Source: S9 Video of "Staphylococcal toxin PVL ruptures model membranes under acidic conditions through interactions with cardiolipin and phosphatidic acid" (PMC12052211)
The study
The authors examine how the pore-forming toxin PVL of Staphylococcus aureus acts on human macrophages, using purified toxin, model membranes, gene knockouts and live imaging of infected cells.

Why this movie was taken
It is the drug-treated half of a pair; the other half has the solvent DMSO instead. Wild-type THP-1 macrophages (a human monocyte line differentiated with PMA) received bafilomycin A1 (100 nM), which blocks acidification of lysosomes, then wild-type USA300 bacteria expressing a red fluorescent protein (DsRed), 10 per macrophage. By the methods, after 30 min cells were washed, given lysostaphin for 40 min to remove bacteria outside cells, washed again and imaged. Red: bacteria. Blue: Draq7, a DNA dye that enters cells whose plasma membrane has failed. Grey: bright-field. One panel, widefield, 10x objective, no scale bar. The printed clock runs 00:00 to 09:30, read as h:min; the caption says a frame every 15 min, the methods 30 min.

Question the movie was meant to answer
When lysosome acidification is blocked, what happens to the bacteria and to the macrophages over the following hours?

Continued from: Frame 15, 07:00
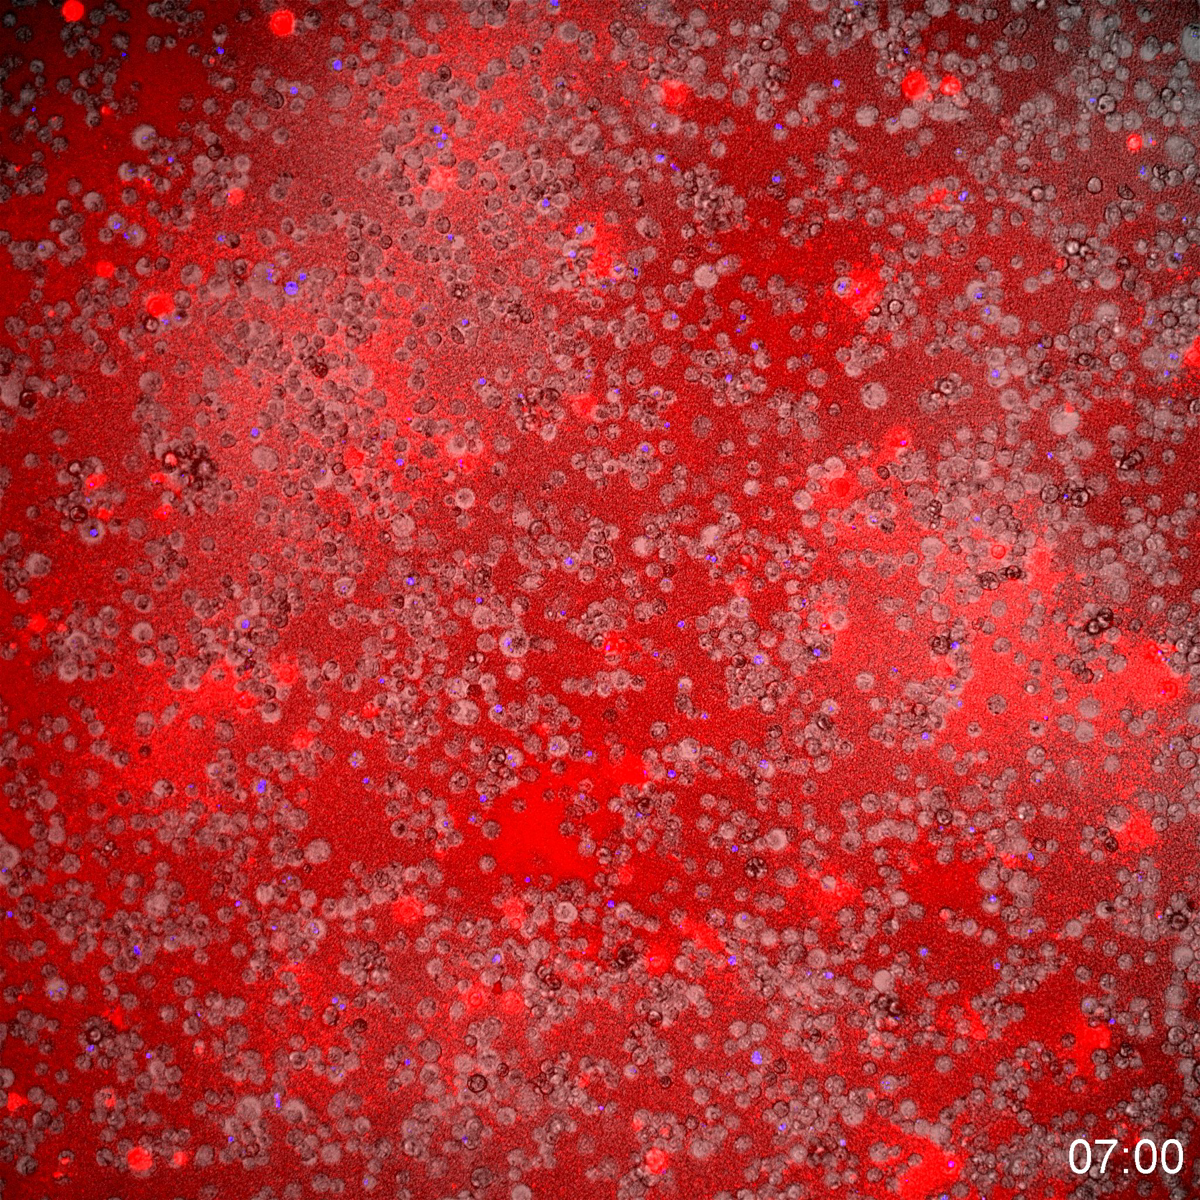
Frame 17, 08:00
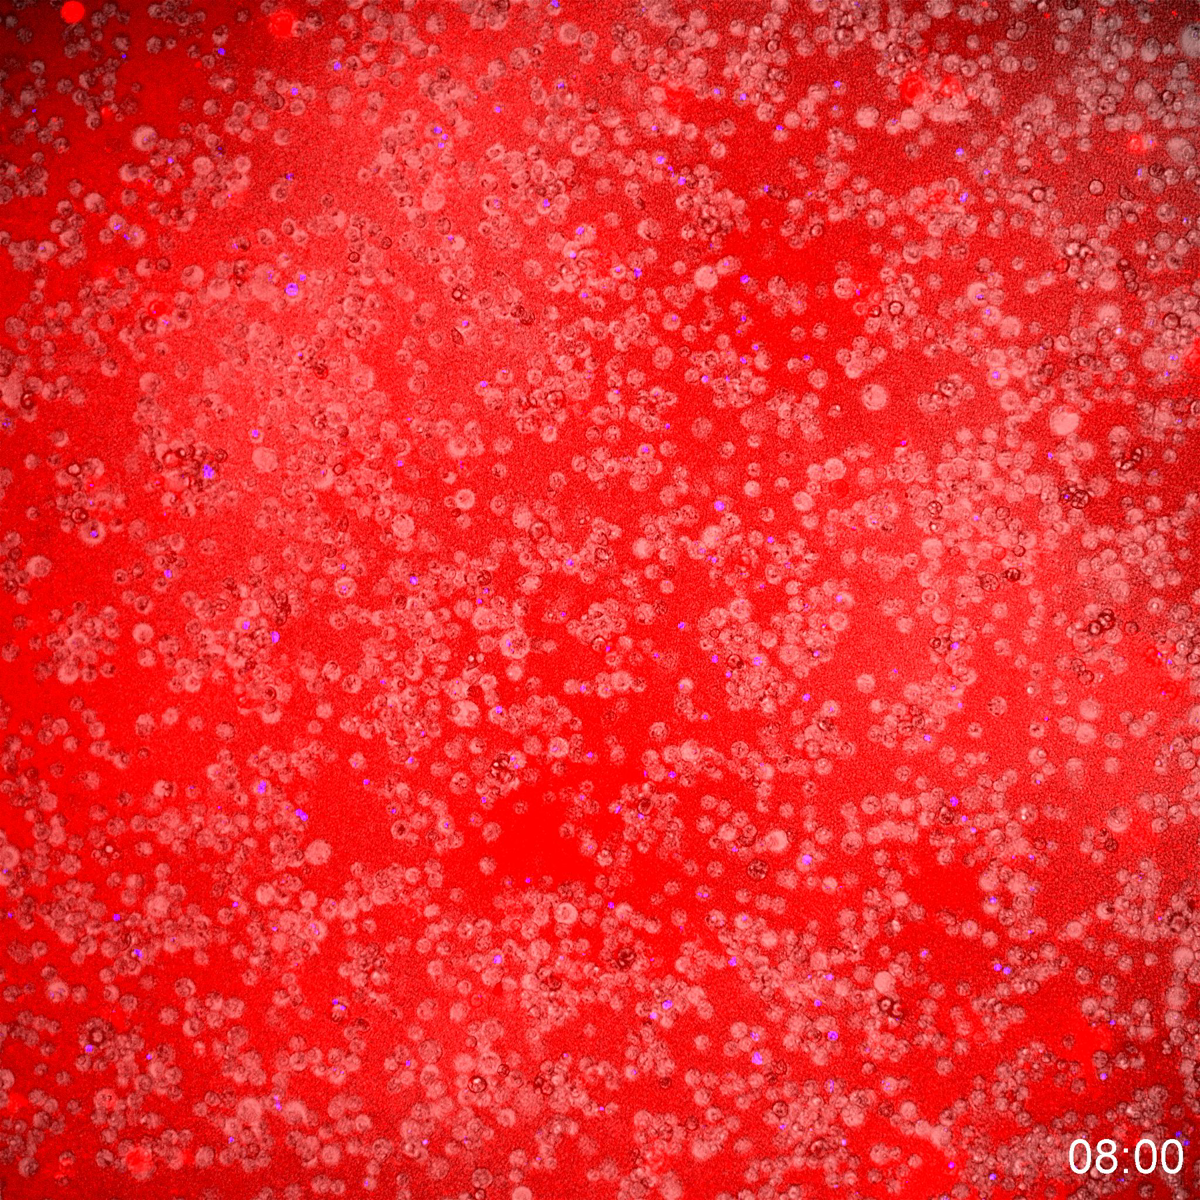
The bacteria keep accumulating, now across the whole culture at once rather than by spreading from a front. DsRed rises at 07:30 and again by 08:00, over the macrophage discs as well as between them. That fits a growing suspension or thickening layer of bacteria adding out-of-focus light, so it does not show that every macrophage has been invaded. Continued maturation of DsRed could contribute, and because the signal now saturates over much of the field, growth rate can no longer be judged.

Old colonies and most DsRed-filled macrophages lose their contrast against this background, which does not prove that they have released their bacteria; a few near the edges remain distinct. The macrophages stay in place as pale, rounded, grainy discs, without renewed spreading or visible wholesale disintegration, so most are probably inert remains. Draq7 spots increase modestly, from about 190 to 230, with new ones small and scattered, so this late bacterial growth brings a slow trickle of detectable DNA staining rather than a matching wave.

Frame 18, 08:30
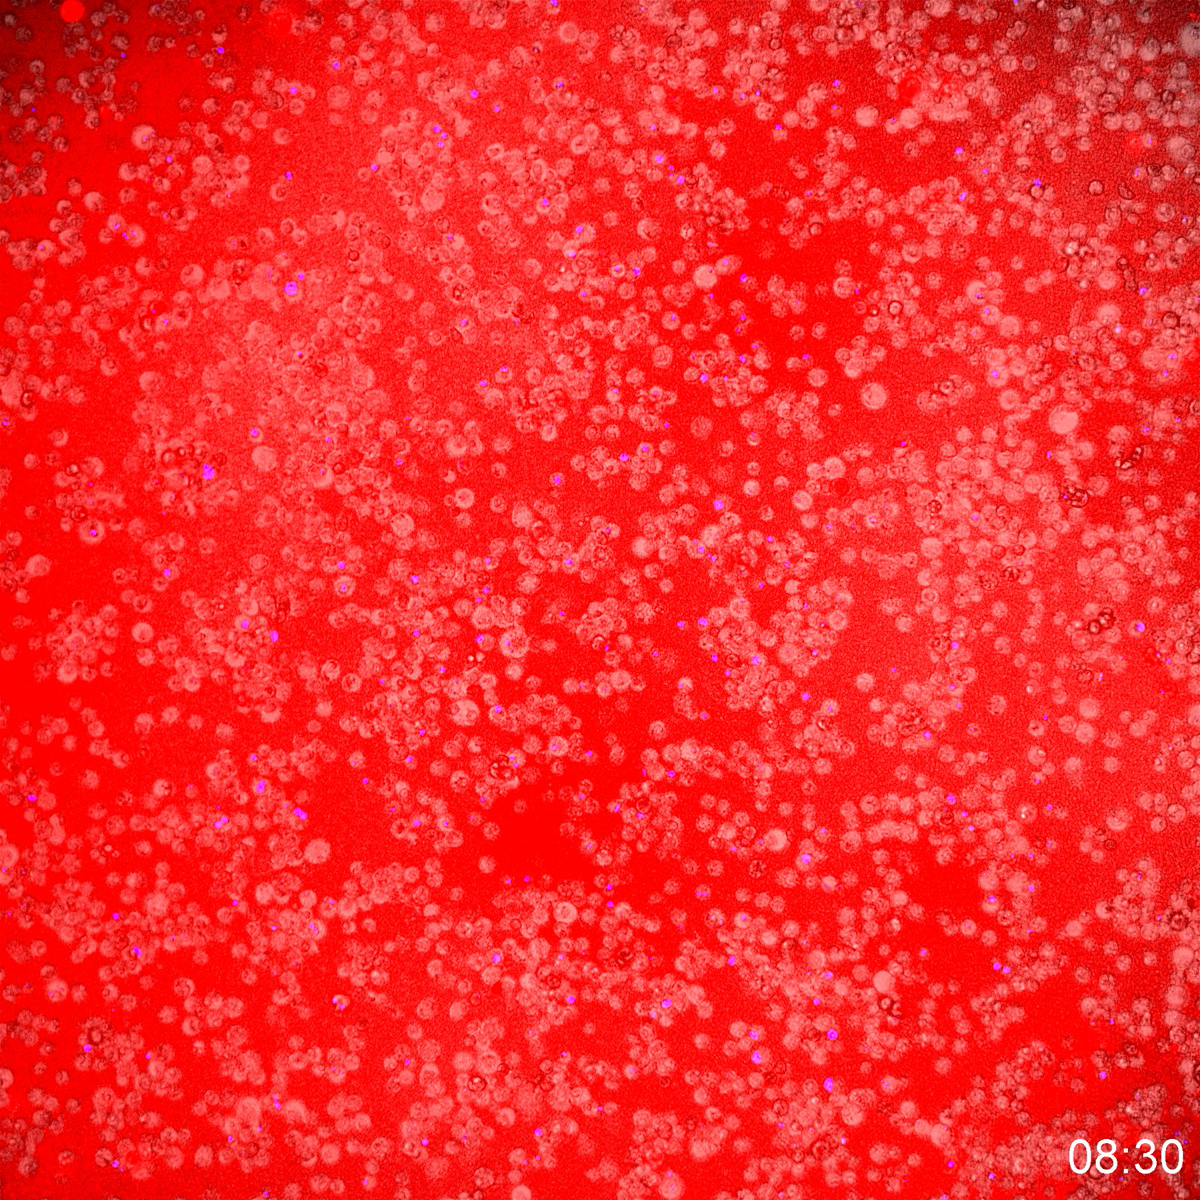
The bacteria are still adding DsRed signal half an hour later, most visibly where there was headroom, such as the less bright left side and corners. In already saturated areas the signal can no longer report growth. The rise is again diffuse and lies over macrophages and gaps alike, as expected if bacteria in suspension or in a thickening layer keep accumulating. DsRed maturing in bacteria that have stopped dividing would look the same, so continued division is likely but not shown. Most of the last distinct DsRed-filled macrophages near the edges now merge with this background, so their fate can't be followed.

The macrophages barely change: the same pale, grainy discs and clumps keep their positions and outlines, supporting the view that most are inert remains. Almost all Draq7 spots from 08:00 persist, and about 50 small ones join them, raising the total from about 230 to 275; their pinker tint comes from overlapping DsRed. More DNA is slowly becoming stainable, perhaps as further membranes fail or remnants become accessible, within the limits of Draq7 noted earlier.

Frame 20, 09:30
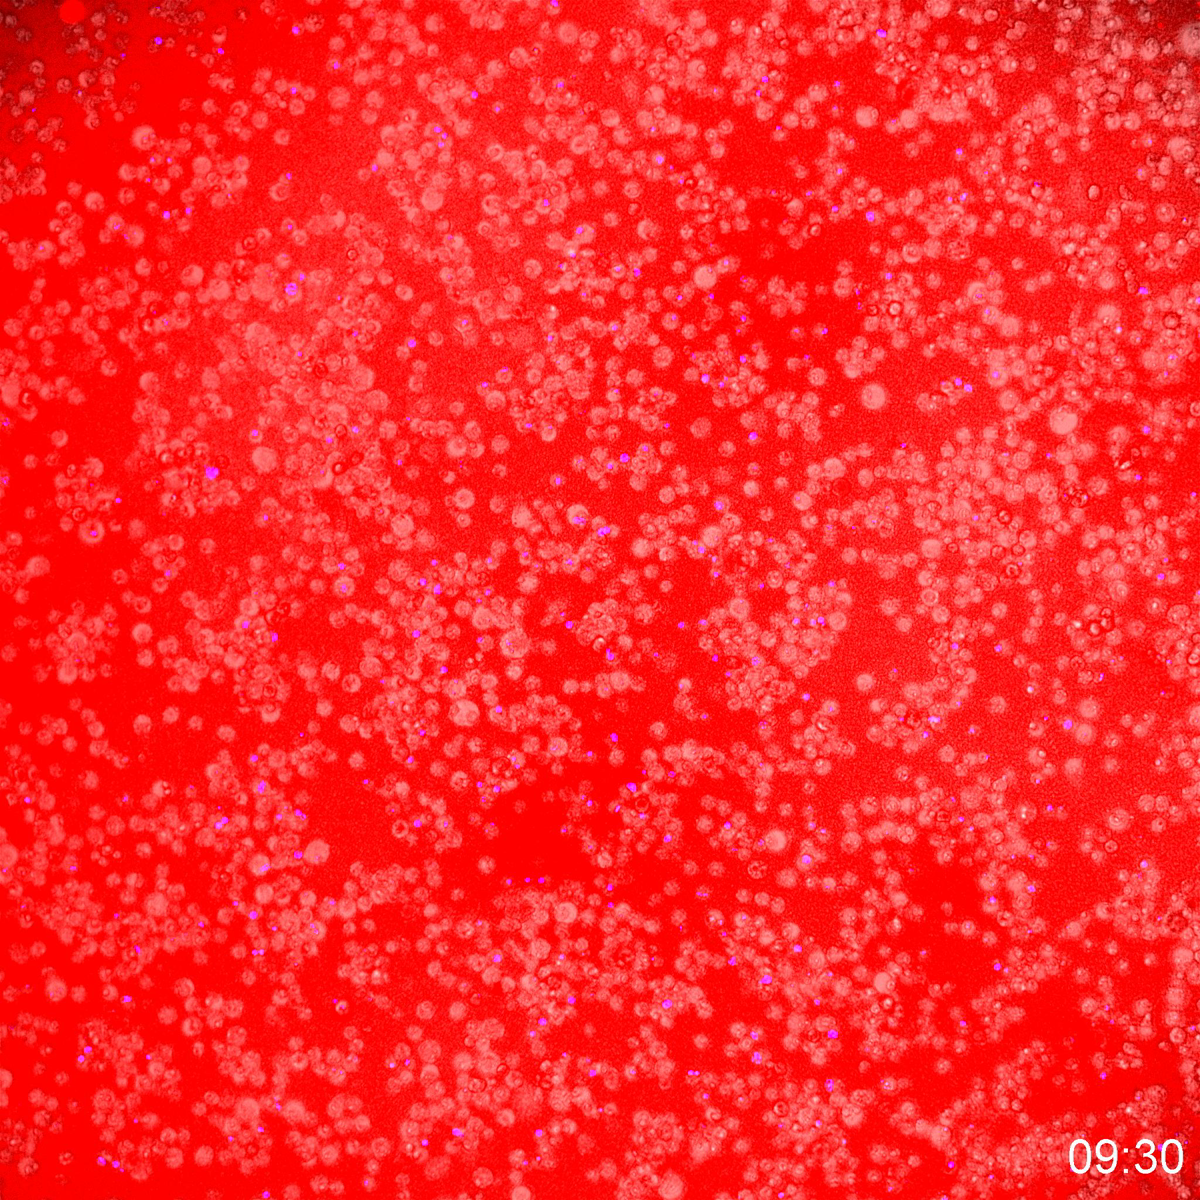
The culture has reached its end state: bacteria occupy the whole field and the macrophages persist only as remains. DsRed still rises in the dimmer corners and along the right edge, mostly by 09:00, so bacteria there probably keep accumulating, or their DsRed keeps maturing. Saturation hides any change elsewhere.

The macrophages hold their positions as pale discs. Their rims and grain soften, which could be slow decay but also focus drift or the brighter bacterial layer. Draq7 spots rise from about 275 to 350 by 09:00 and then level off, nearly double the number at 07:00, though most are much smaller than the early nuclei; a pair beside one small clump appears by 09:00 and persists, while others fade. This slow return probably reflects late membrane failure or stainable DNA remnants, and it still marks only about one disc in six.

Overall, bafilomycin did not stop bacteria growing, leaving macrophages and overrunning the culture, and visible host damage far exceeded what Draq7 registered. Much of the late damage probably came from bacteria outside cells, so it says little about phagosomal acid. Whether the drug delayed escape or reduced Draq7-detectable death needs the DMSO movie.

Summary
THP-1 macrophages engulf USA300 into phagosomes, and bafilomycin should block the V-ATPase that acidifies them. At 00:00 DsRed marks compact bacterial clusters in a minority of macrophages, and most cells exclude Draq7. By 01:30 bacteria are multiplying at infected sites. By 03:00 they form dense colonies around Draq7-positive remains, while other macrophages stay round, packed with DsRed and Draq7-negative. Some of these later lose their outline and give rise to bacterial clouds, at different times; in two, Draq7 enters in the same half hour. From about 04:30 the released bacteria, with lysostaphin washed away, merge into carpets, covering nearly the whole field by 06:00. Spread macrophages then largely disappear, leaving pale, rounded discs, probably damaged by secreted toxins, exhausted medium or both. Draq7-positive nuclei rise from about 90 to 330 at 04:30 to 05:00, fall to 180 by 06:00, then return slowly as small spots, about 350 by 09:00. DsRed saturates much of the field by 08:00, so later growth can't be measured.

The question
Partly answered. Under bafilomycin, bacteria still multiply (00:00 to 03:00), leave some macrophages (by 03:30) and overrun the culture (04:30 to 06:00). If the drug worked, acidification is therefore not strictly required for growth or escape; the movie doesn't show acidification. Other work found that acid promotes USA300 growth in macrophage phagolysosomes (PMC6050959). In the DMSO movie, bacteria spread on a similar schedule: DsRed marks about a quarter of the field at 04:30 and half at 06:00 in both. The DMSO field starts with over twice as much DsRed, and its Draq7-positive nuclei rise further by 04:30 (about 45 to 540, against 90 to 330), with similar numbers of macrophage discs at the end. Bafilomycin may therefore reduce early membrane failure, but lower starting infection could explain this, and each condition is one field. Any delay in escape is not evident at this level. PVL's role is not tested.

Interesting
1. Macrophages look ruined by 06:00 while Draq7-positive nuclei have nearly halved from their peak, and most of those stained at 04:30 have lost the dye. The DMSO movie shows the same fall, so it does not need the drug. Bacterial nuclease may degrade host DNA, or bacteria may mask or take up the dye. I am confident of the loss, not its cause. Test with a nuclease mutant, fresh Draq7 late on, and LDH release.

2. A few macrophages keep compact DsRed loads for hours, one near the upper edge from 03:00 to 08:00 without Draq7, while others release theirs by 03:30 as Draq7 enters. Bacterial growth, toxin expression or host resistance may differ. I am moderately sure, since intactness is hard to judge. Test by high-magnification tracking with division and agr reporters.

3. Macrophages in the last lightly colonized patch stay dark and partly angular at 06:00, then become pale and round by 07:00. Damage may need high local bacterial density. I am moderately sure of the pattern. Test with continuous lysostaphin, toxin mutants, filtered supernatant and buffered, replenished medium.

